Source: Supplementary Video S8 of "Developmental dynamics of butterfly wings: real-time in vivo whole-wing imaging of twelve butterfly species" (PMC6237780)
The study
The authors photograph the wings of living butterfly pupae of twelve species over the pupal period, to compare how whole wing tissues and their colour patterns develop. In many species the forewing is surgically lifted to expose the wing surfaces; in species with transparent pupae the wing is viewed through the intact cuticle.

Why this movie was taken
It covers the common tiger, Danaus genutia (Danainae), chosen for its distinct black and red (orange) areas and its vein-dependent pattern. One unoperated pupa is shown in a single view, with the dorsal forewing seen through the transparent cuticle. There is no fluorescent marker or stain; colours are those of an ordinary colour photograph. A digital single-lens reflex camera with close-up lenses took one still per minute, and the stills were compiled into a time-lapse. The figure legend says recording began within 1 h of pupation, but the methods allow a later start for Danainae. No clock or scale bar is seen in the two frames checked, and the real time per movie frame is not stated.

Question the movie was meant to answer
How does the appearance of the dorsal forewing change during pupal life, and where and when do its colours appear?

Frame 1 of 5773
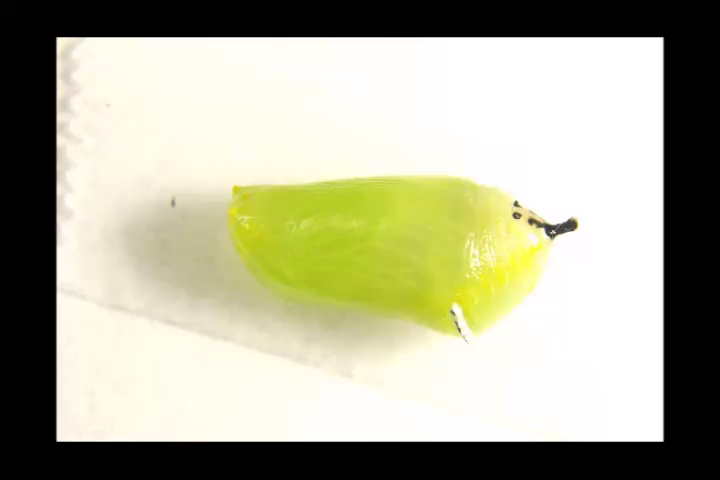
The pupa of a common tiger is rebuilding a caterpillar's body into a butterfly's. It lies on its side, with the dark cremaster at the abdominal tip and the head at the opposite end; the patterned ridge is probably the dorsal abdominal band typical of *Danaus*. The forewing covers much of the flank beneath clear cuticle, its hinge toward the head and its outer margin toward the abdomen.

The wing is a flat sac of two epithelial sheets, with haemolymph and tracheae running through the spaces that become veins. In other butterflies, its cells divide, then some become scale precursors, each extending one flattened, chitinous scale. Patterning signals assign each scale a fate early, but pigments come late: usually ommochromes for red-orange first, then melanin for black. The movie tests when and where these appear, and whether they follow the veins.

For now the wing is unpigmented and nearly see-through, so the green of the underlying body, probably bile pigments and carotenoids in haemolymph and fat body, shows through. Faint lengthwise streaks probably mark veins or tracheae. The dark marks on the cremaster and ridge belong to the pupal cuticle, not to wing scales. This fits an early pupa, though its exact age is uncertain.

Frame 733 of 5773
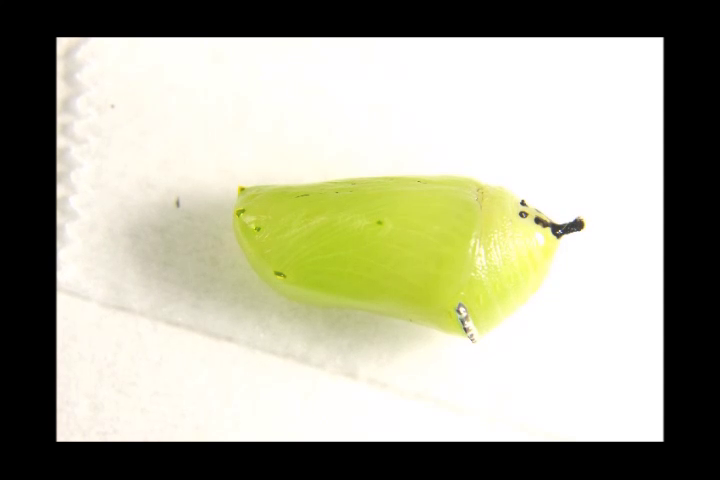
The pupa is finishing its outer cuticle while the wing beneath stays unpigmented. The dorsal abdominal band passes from matte white through yellow and reddish tints to a silvery mirror, and the yellow bumps near the head become dark with golden glints. In related danaines, epidermal cells produce such mirrors by secreting many thin endocuticle layers that reflect by interference. Here the transient tints fit layers being added or changing spacing. Darker pigment beneath may contribute, though a mirror can also look dark when it reflects dark surroundings.

A small spot over the middle of the forewing also sharpens during this process. Its timing suggests another cuticular spot rather than the first scale pigment, and it should stay in place as the wing colours.

The abdomen loses much of its strong yellow and the wing's boundary with it becomes clearer, perhaps as the cuticle hardens and internal tissues rearrange. The wing still shows green body tissue and faint streaks; any scale formation is not resolved.

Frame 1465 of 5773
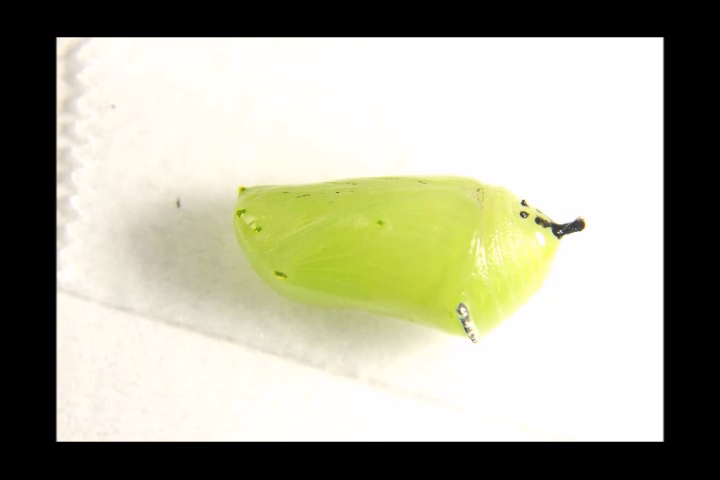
The pupa has largely completed the visible finishing of its cuticle, and development has moved out of sight into the wing epithelium. The abdominal band stays silvery, and the spots keep their positions and darkness. The mid-wing spot neither spreads nor shifts, which supports a cuticular origin, although only later wing colouring can settle it.

The forewing turns slightly paler and milkier, gradually rather than in a step, and fine lines fanning from near its hinge become a little easier to see. The wing sheets may be scattering more light as cells rearrange and scale precursors begin to grow out, partly veiling the green body beneath. Fat body or haemolymph changes, or a small exposure drift, could produce the same slight paling, so this is not evidence that scales have formed.

No red-orange or black appears on the wing. In other butterflies, scale cells are specified and build their chitin well before they make pigment, so a colourless wing here does not mean an inactive one.

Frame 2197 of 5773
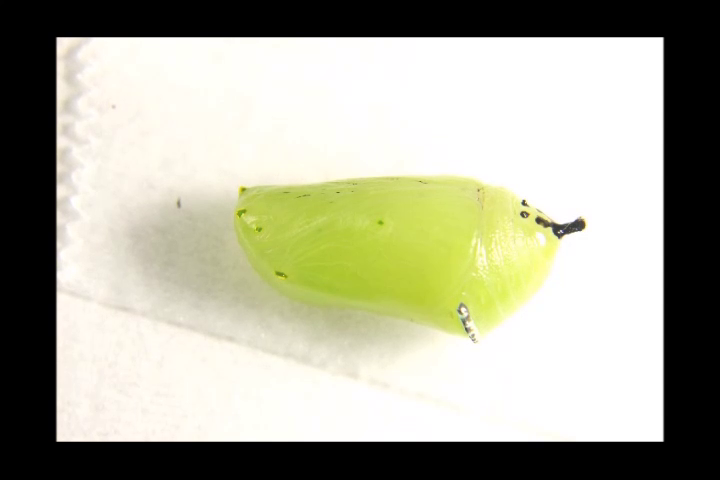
The forewing is still colourless more than a third of the way through the movie, but its outer half is beginning to hide what lies within and behind it. The pale vein or tracheal lines there lose about a quarter of their contrast in the second half of the interval, while those near the hinge stay as clear as before. No red-orange or black is visible. The outer cuticle looks stable: the silvery abdominal band and golden-glinting spots keep their shape and place, and the mid-wing spot neither spreads nor shifts.

Overall brightness does not rise beyond the drift shared with the paper, so the fading of the outer lines is the better sign that the wing is growing less transparent. In the nymphalid *Junonia orithya*, wing tissue also turns from transparent to grey-white as its epithelial cells align and scales grow (PMC3931798). Tracheae shifting or sinking deeper could blur the lines too.

In other butterflies, this long quiet stretch is when scale cells extend their flattened outgrowths, lay down chitin and build ridges before pigment accumulates. Similar work is probably under way here, but single scales cannot be resolved. The absence of colour shows only that visible pigment comes later, not when each scale's colour fate is set.

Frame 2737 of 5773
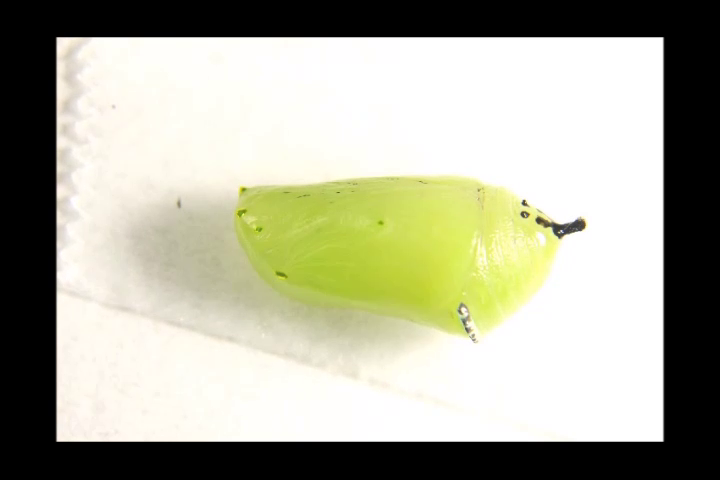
The forewing still carries no red-orange or black pigment almost halfway through the movie, but its outer part is slowly growing paler and less transparent. The pale vein or tracheal lines there have almost vanished, while those near the hinge remain clear and that region keeps its green. The paling builds gradually, with only a faint shift toward yellow.

This pale tone is probably not the start of adult pigmentation, because it is diffuse and follows neither veins nor the spaces between them. More likely, the wing itself is clouding from its outer part inward, as growing scales and their chitin scatter light and mask both the lines and the green body. Tissue behind the wing may also be changing, as fat body shifts or the mix of blue bile pigment and yellow carotenoid alters, but that alone would not erase lines lying in the wing. An exposure drift is a poor explanation, because the area near the hinge and the paper's shadow do not brighten with the outer wing.

The mid-wing spot and the silvery band hold steady, so the finished cuticle is an unlikely source of the change.

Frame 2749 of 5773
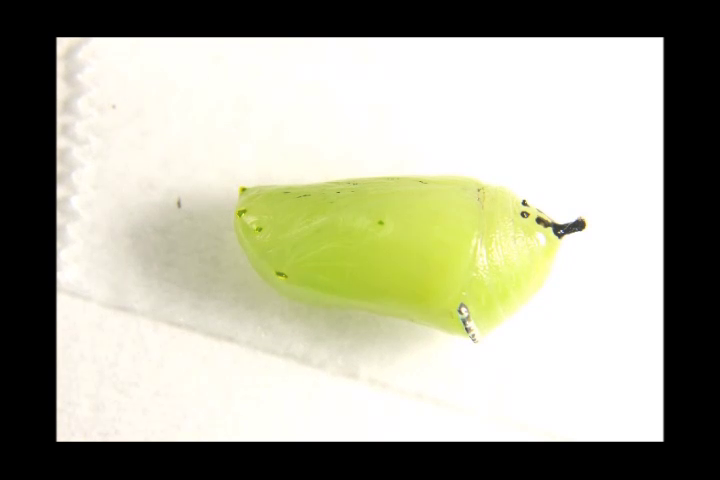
The pupa does not visibly change over these few frames. The forewing stays unpigmented, keeping its greener area near the hinge and paler outer part, and the mid-wing spot, golden-glinting bumps and silvery band all hold their places. The slight difference in tone is shared by the paper around the pupa, so it reflects lighting or exposure rather than pigment or tissue rearrangement. That is a caution for the earlier paling: a shift in overall tone can mimic part of it, although it would not by itself explain why the outer wing changed more than the base.

The stillness says little about the wing's activity, because scale growth and chitin deposition, which are probably continuing, are too slow and too fine to show over so short an interval at this magnification.

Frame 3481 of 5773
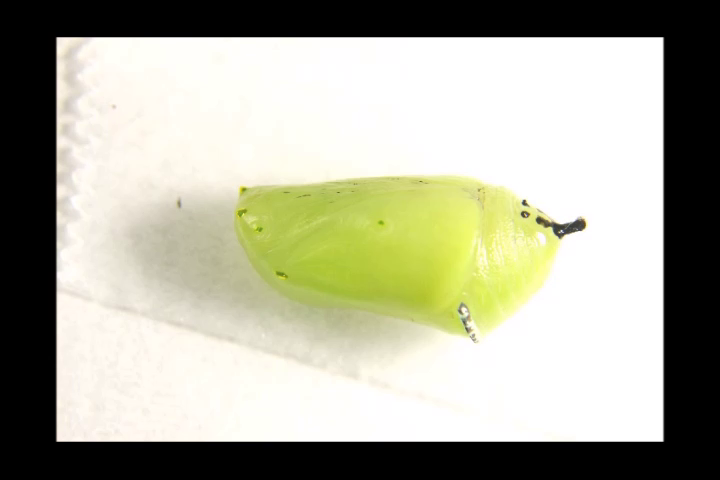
The forewing continues to turn cloudier, although its scales still show no red-orange or black. The front half and the outer rim become paler, and the rounded outer margin now stands out against the abdomen. Broad pale streaks fanning from near the hinge grow smoother and more distinct. The change is uneven, because the area just inside the hind outer corner turns a deeper green instead, which sharpens the rim further. It builds gradually, and the rim persists once it appears.

Because the new contrast follows the wing's own edge, and one part pales while another deepens, a shift in exposure explains it poorly. It supports the idea that the wing is masking the green body, probably as scales elongate and deposit chitin, which scatters light before pigment arrives. The deeper patch may mark where the wing is still clearer or where body tissue behind it has shifted. Withdrawal of the tissue from the overlying cuticle could also sharpen the margin, and individual scales cannot be resolved.

The mid-wing spot and silvery band remain unchanged, so the finished cuticle is probably not responsible.

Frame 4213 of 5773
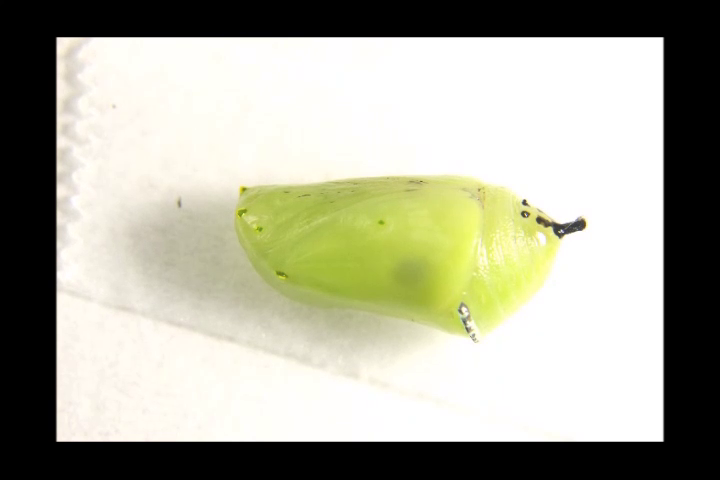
The forewing now reveals part of its adult pattern without visible pigment: a cluster of pale islands emerges in the outer wing toward the front edge. They become detectable in about the first quarter of the interval, then strengthen steadily. They hold their paleness and lose some green, while the scales around them dim slightly. Their place matches the white oblique band of *D. genutia* (PMC10889466). Their scales are probably scattering light more strongly than their neighbours, a difference in scale maturation or structure rather than the first pigment.

In the last fifth of the interval, a soft-edged grey patch darkens near the outer margin, toward the dorsal hind edge, much faster than the islands. Its blur suggests a source beneath the cloudy forewing, where the hindwing is folded. Male *Danaus* carry a black scent patch in the basal third of the hindwing's Cu2 vein, and females lack it (PMC10889466). In a *D. chrysippus* pupa filmed in the same study, a similar patch was present before the forewing coloured, and the adult that emerged bore a black hindwing patch. So this is probably melanin in that patch, which would make the pupa male, although injury, infection or gut contents remain possible.

If so, specialized hindwing scales blacken before any visible red-orange.

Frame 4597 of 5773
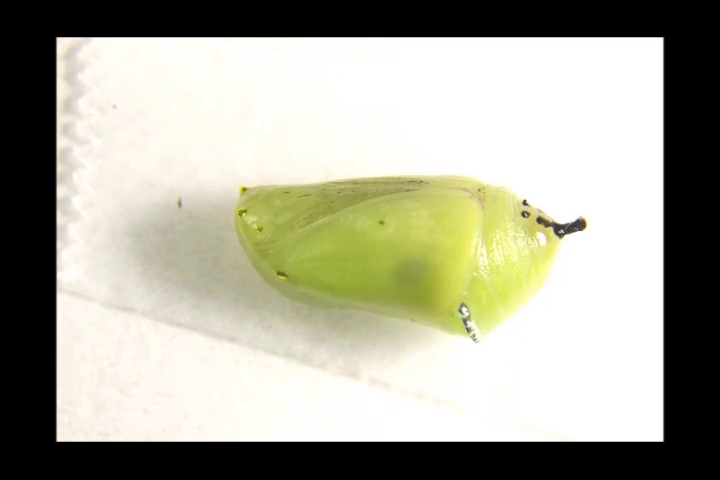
The adult's ventral appendages are beginning to darken, while the forewing strengthens its pale islands without red-orange or black. A grey-brown tone builds gradually in the long strip between the wing's front edge and the ventral midline, where the legs, antennae and proboscis lie folded. It runs in lengthwise streaks and stops at the wing's front edge, now a sharper boundary. The neighbouring wing dims much less, so exposure alone cannot explain it. The likely cause is melanin forming and adult cuticle tanning in these appendages, perhaps with their own dark scales, preparing stiff, usable limbs for emergence. Some fine lines I earlier assigned to the wing may have been appendage edges.

The islands gain about half as much contrast again, and small pale dots join them near the outer margin. Late in the interval, the outer wing begins to lose its green for a faint tan, perhaps the first trace of pigment around them.

The grey patch keeps its place and rounded outline, deepening little more than the wing around it. This argues against a brief shadow or moving gut contents and strengthens the case for a male's hindwing scent patch, though a fixed lesion remains possible.

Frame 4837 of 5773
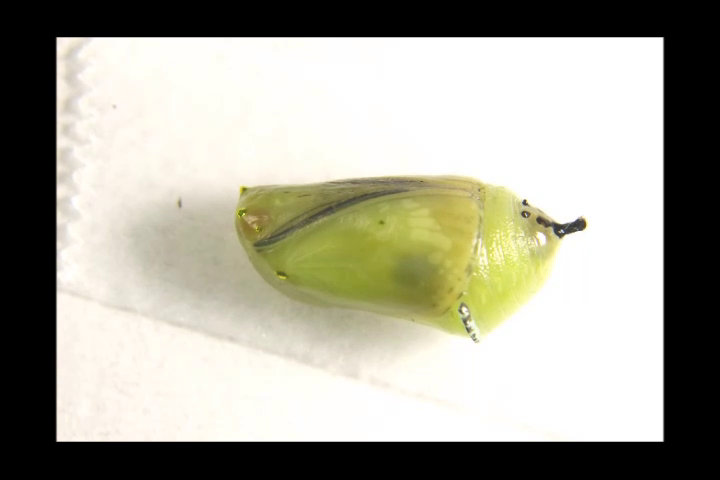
The forewing's white pattern sharpens as the first pigment gathers around it, while the adult head and appendages colour up. The pale islands near the front edge and the row of dots along the margin roughly double in contrast, mainly because a tan tone deepens around them. Their scales probably stay unpigmented while surrounding scales begin making pigment. The tan could be early melanin or ommochrome. By the end, tiny dark specks dot the outer margin near the hind corner, probably the first visible melanin on the forewing.

Along the wing's front edge, paired dark lines appear first midway and extend toward the head, blackening rapidly. The antenna lying there probably contributes most, though the wing's leading vein may also be darkening. A reddish-brown patch on the head, visible only late, is probably the compound eye gaining ommochrome screening pigment.

The grey patch keeps its place and strengthens slightly, still consistent with a scent patch. The area near the hinge remains green, so visible pigmentation of the forewing starts distally.

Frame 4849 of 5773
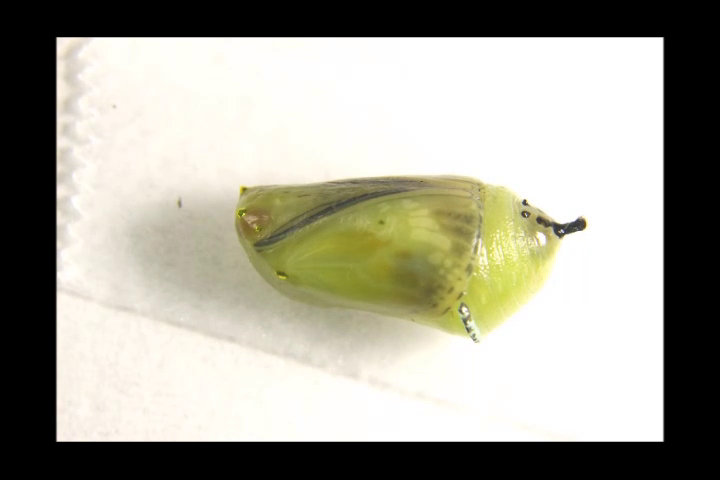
The forewing scales have entered rapid pigmentation, with black and orange areas becoming visible together within a dozen frames. Near the wing tip, beyond the white islands, the tan gives way to smoky lengthwise bands separated by paler lines. The marginal specks enlarge, and the hind outer corner darkens. Scale cells there are probably polymerizing melanin, so the earlier tan now looks more like incipient melanin than ommochrome. The paler lines seem to continue the vein-like gaps between the white islands, suggesting that darkening begins between veins, although the adult's veins are also black.

In the mid-wing, diffuse amber patches appear where the adult is orange, likely early ommochrome. Their shared timing shows no clear orange-before-black order. The white islands stay pale, consistent with scales that never make pigment.

The mid-wing spot remains unchanged as the wing colours around it, strongly supporting its cuticular origin. New darkening now overlaps the grey patch, making its outline a poorer test of the scent-pouch guess.

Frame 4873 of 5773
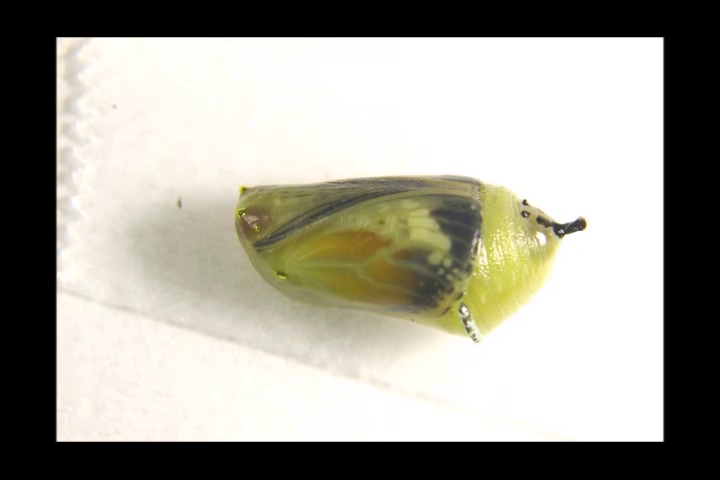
The forewing scales are filling in the adult pattern compartment by compartment, with the veins lagging behind. Near the tip, the smoky bands turn almost solid black, fastest in the first third of the interval, as melanin builds up between pale veins. Blackening then strengthens toward the hind outer corner. Orange deepens more gradually in the discal cell and the spaces behind it, extending toward the hinge, probably because scales there mature later rather than because pigment moves.

The adult's veins are black, so their scales probably melanize later; the front edge and the area just beyond the discal cell, also black in adults, are still pale. If precursors simply leaked from vein haemolymph, I would expect veins to colour first. Position-dependent timing of pigment enzymes or precursor uptake fits better, though the movie cannot separate these.

The white islands stay pale against black neighbours, showing how sharply scale fates divide. The grey patch is now lost beneath forewing pigment, leaving the scent-pouch guess unresolved.

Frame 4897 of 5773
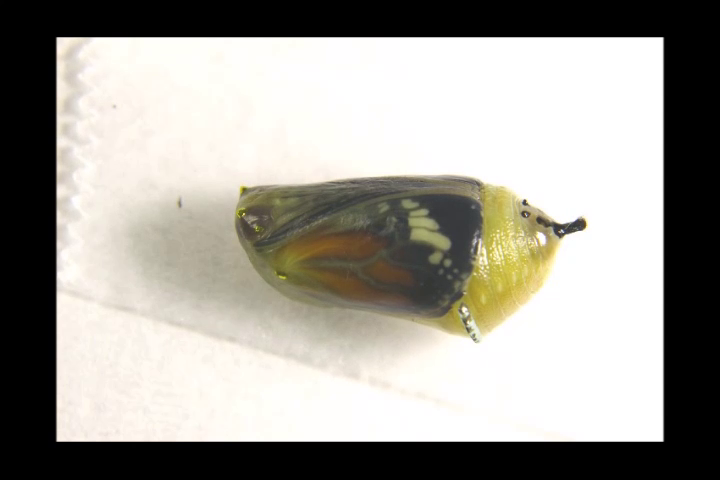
Melanin-making scales are now closing the gaps in the black pattern, and the veins have begun to follow. The pale lines through the tip's black field vanish by mid-interval, while the veins around and behind the discal cell only grey. This supports the earlier expectation that vein scales melanize late, and suggests they also mature from the tip inward.

Just beyond the discal cell, dark blocks appear early between pale veins and then fill in. The front edge greys more slowly. Black encloses the white islands, sharpening their borders as their scales stay pale. Orange deepens and reaches closer to the hinge, probably as ommochromes accumulate. Its browner tone may partly come from pigment on the wing's underside or the hindwing.

The presumed eye darkens, and the abdomen shifts from green to golden yellow, perhaps through adult pigmentation or loss of bile-pigment colour, though colour balance may contribute. The mid-wing cuticular spot is now lost against the darkening wing.

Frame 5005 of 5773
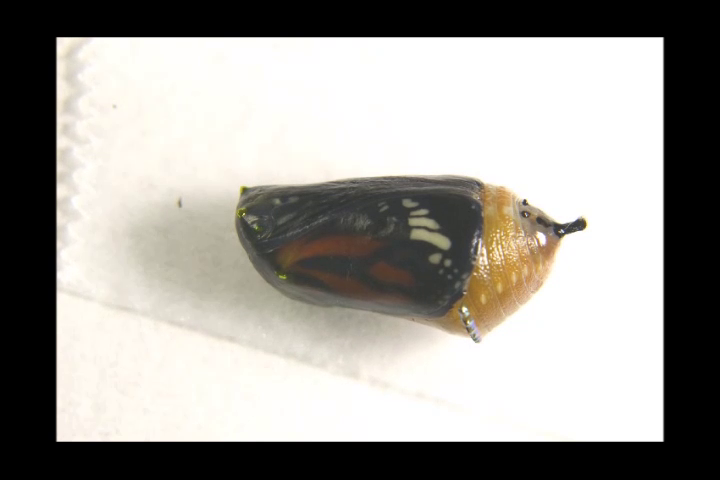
The scale cells are completing the adult forewing pattern: the late-melanizing veins now divide the orange into separate areas. Veins around and behind the discal cell go from grey to black in the first third of the interval, and their dark borders broaden slightly. The front edge and hinge blacken by about mid-interval, after which changes are mainly slow deepening. This supports the tip-to-hinge, between-veins-before-veins sequence, as if vein scales run the same melanin program on a later schedule. Orange becomes redder, probably through ommochrome build-up over a darkening background, and the green at the hinge shrinks to a yellowish remnant.

The head and thorax also turn nearly black around pale spots, resembling adult *Danaus* markings, and the presumed eye merges into them. The abdomen changes more gradually, from yellow to orange. Because the white wing islands do not turn orange with it, adult abdominal pigment is now a better explanation than colour balance, though loss of bile pigment may still contribute.

In the second half, the silvery abdominal band takes on a blue-violet tint. If it is a layered reflector, its layers are probably thinning or drawing closer, an early sign that the old cuticle is changing.

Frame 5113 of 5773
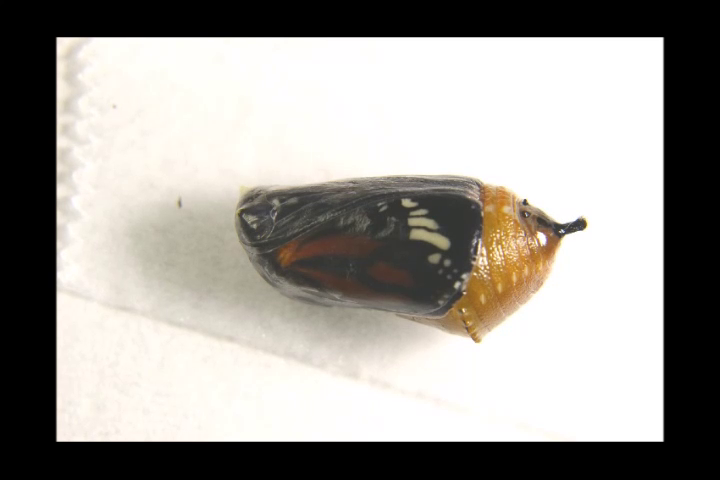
The pupa is dismantling its old cuticle before emergence, while the forewing pattern beneath is essentially finished. The abdominal band's mirror, already tinted blue-violet, fades in the first third of the interval, exposing orange-brown tissue, and the golden glints near the head disappear over the same period. A colour shift followed by loss supports the layered-reflector explanation, since in related danaines such mirrors fail when their layers dry or change spacing. Moulting fluid is probably digesting the inner cuticle and then being resorbed, which would disrupt the stack.

Late in the interval, pale outlines appear rather abruptly around the head and along the wing's hind edge, a shoulder bump turns translucent, and the folded appendages stand out in sharper relief. Air probably now separates the adult from a thinned shell, although fluid movement or small body shifts could contribute.

The hinge remnant turns from yellowish to amber, suggesting late ommochrome in the last-maturing scales or a clearer view through the cuticle. The abdomen deepens to orange; the white islands do not change. The butterfly has not yet emerged.

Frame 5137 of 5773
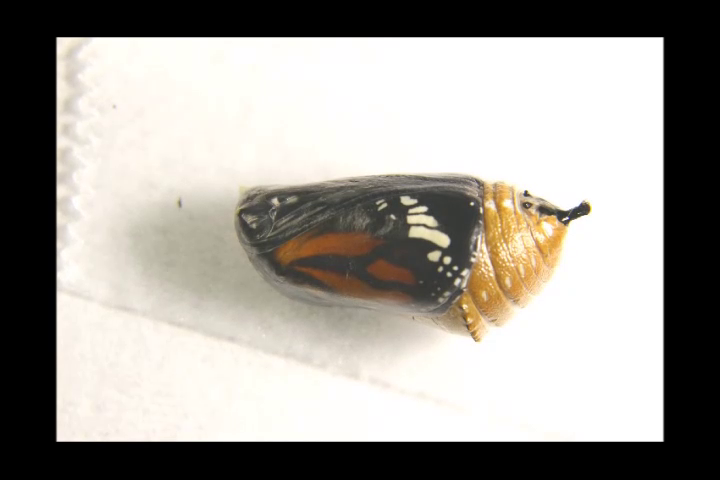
The butterfly appears to be drying inside its old shell and stretching its abdomen before emergence. Grooves between abdominal segments begin to deepen at the start of the interval, then the segments bulge apart and the cremaster shifts slightly outward, with little change near the end. Muscle contraction and haemolymph pressure probably extend the abdomen, pulling the thinned pupal cuticle with it, although drying alone could also sharpen the folds.

Soon after the first grooves appear, the wing's orange brightens, while the white islands and small marginal dots become crisper. The black stays dark, so a simple exposure increase does not explain this well, and new pigment should darken the scales rather than brighten them. More likely, air replaces moulting fluid around the scales; chitin scatters light much more strongly in air than in fluid. Wet scales may therefore have caused some of the duller, browner orange I earlier attributed to pigment build-up and underlying tissue. The abdomen also lightens to gold. The shell has not split.

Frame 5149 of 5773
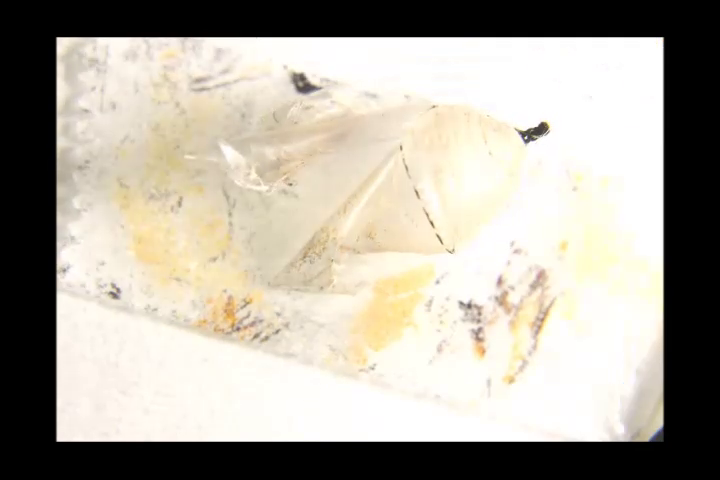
The butterfly has left its pupal shell, and emergence was complete within about ten frames. The split and the exit are not resolved here. In other butterflies, swallowed air and haemolymph pressure burst the thinned cuticle along weak seams, and the legs then pull the body out. A blurred grey form with a dark edge in the corner beyond the paper is probably part of the insect or its shadow.

The shell that remains is collapsed, torn open toward the head and nearly colourless, so the black, orange and white pattern was the adult's. The abdomen's gold left too, supporting adult tissue as its main source. The black cremaster and a dashed dark line along the abdominal ridge stay with the shell, confirming them as pupal cuticle. No silvery mirror survives, consistent with its layers having dried or been digested. The crumpled wing case does not let me locate the mid-wing spot.

Yellow-orange stains on the paper are probably meconium, waste stored during metamorphosis; the dark streaks may be smeared meconium or shed scales. Wing expansion is not visible.

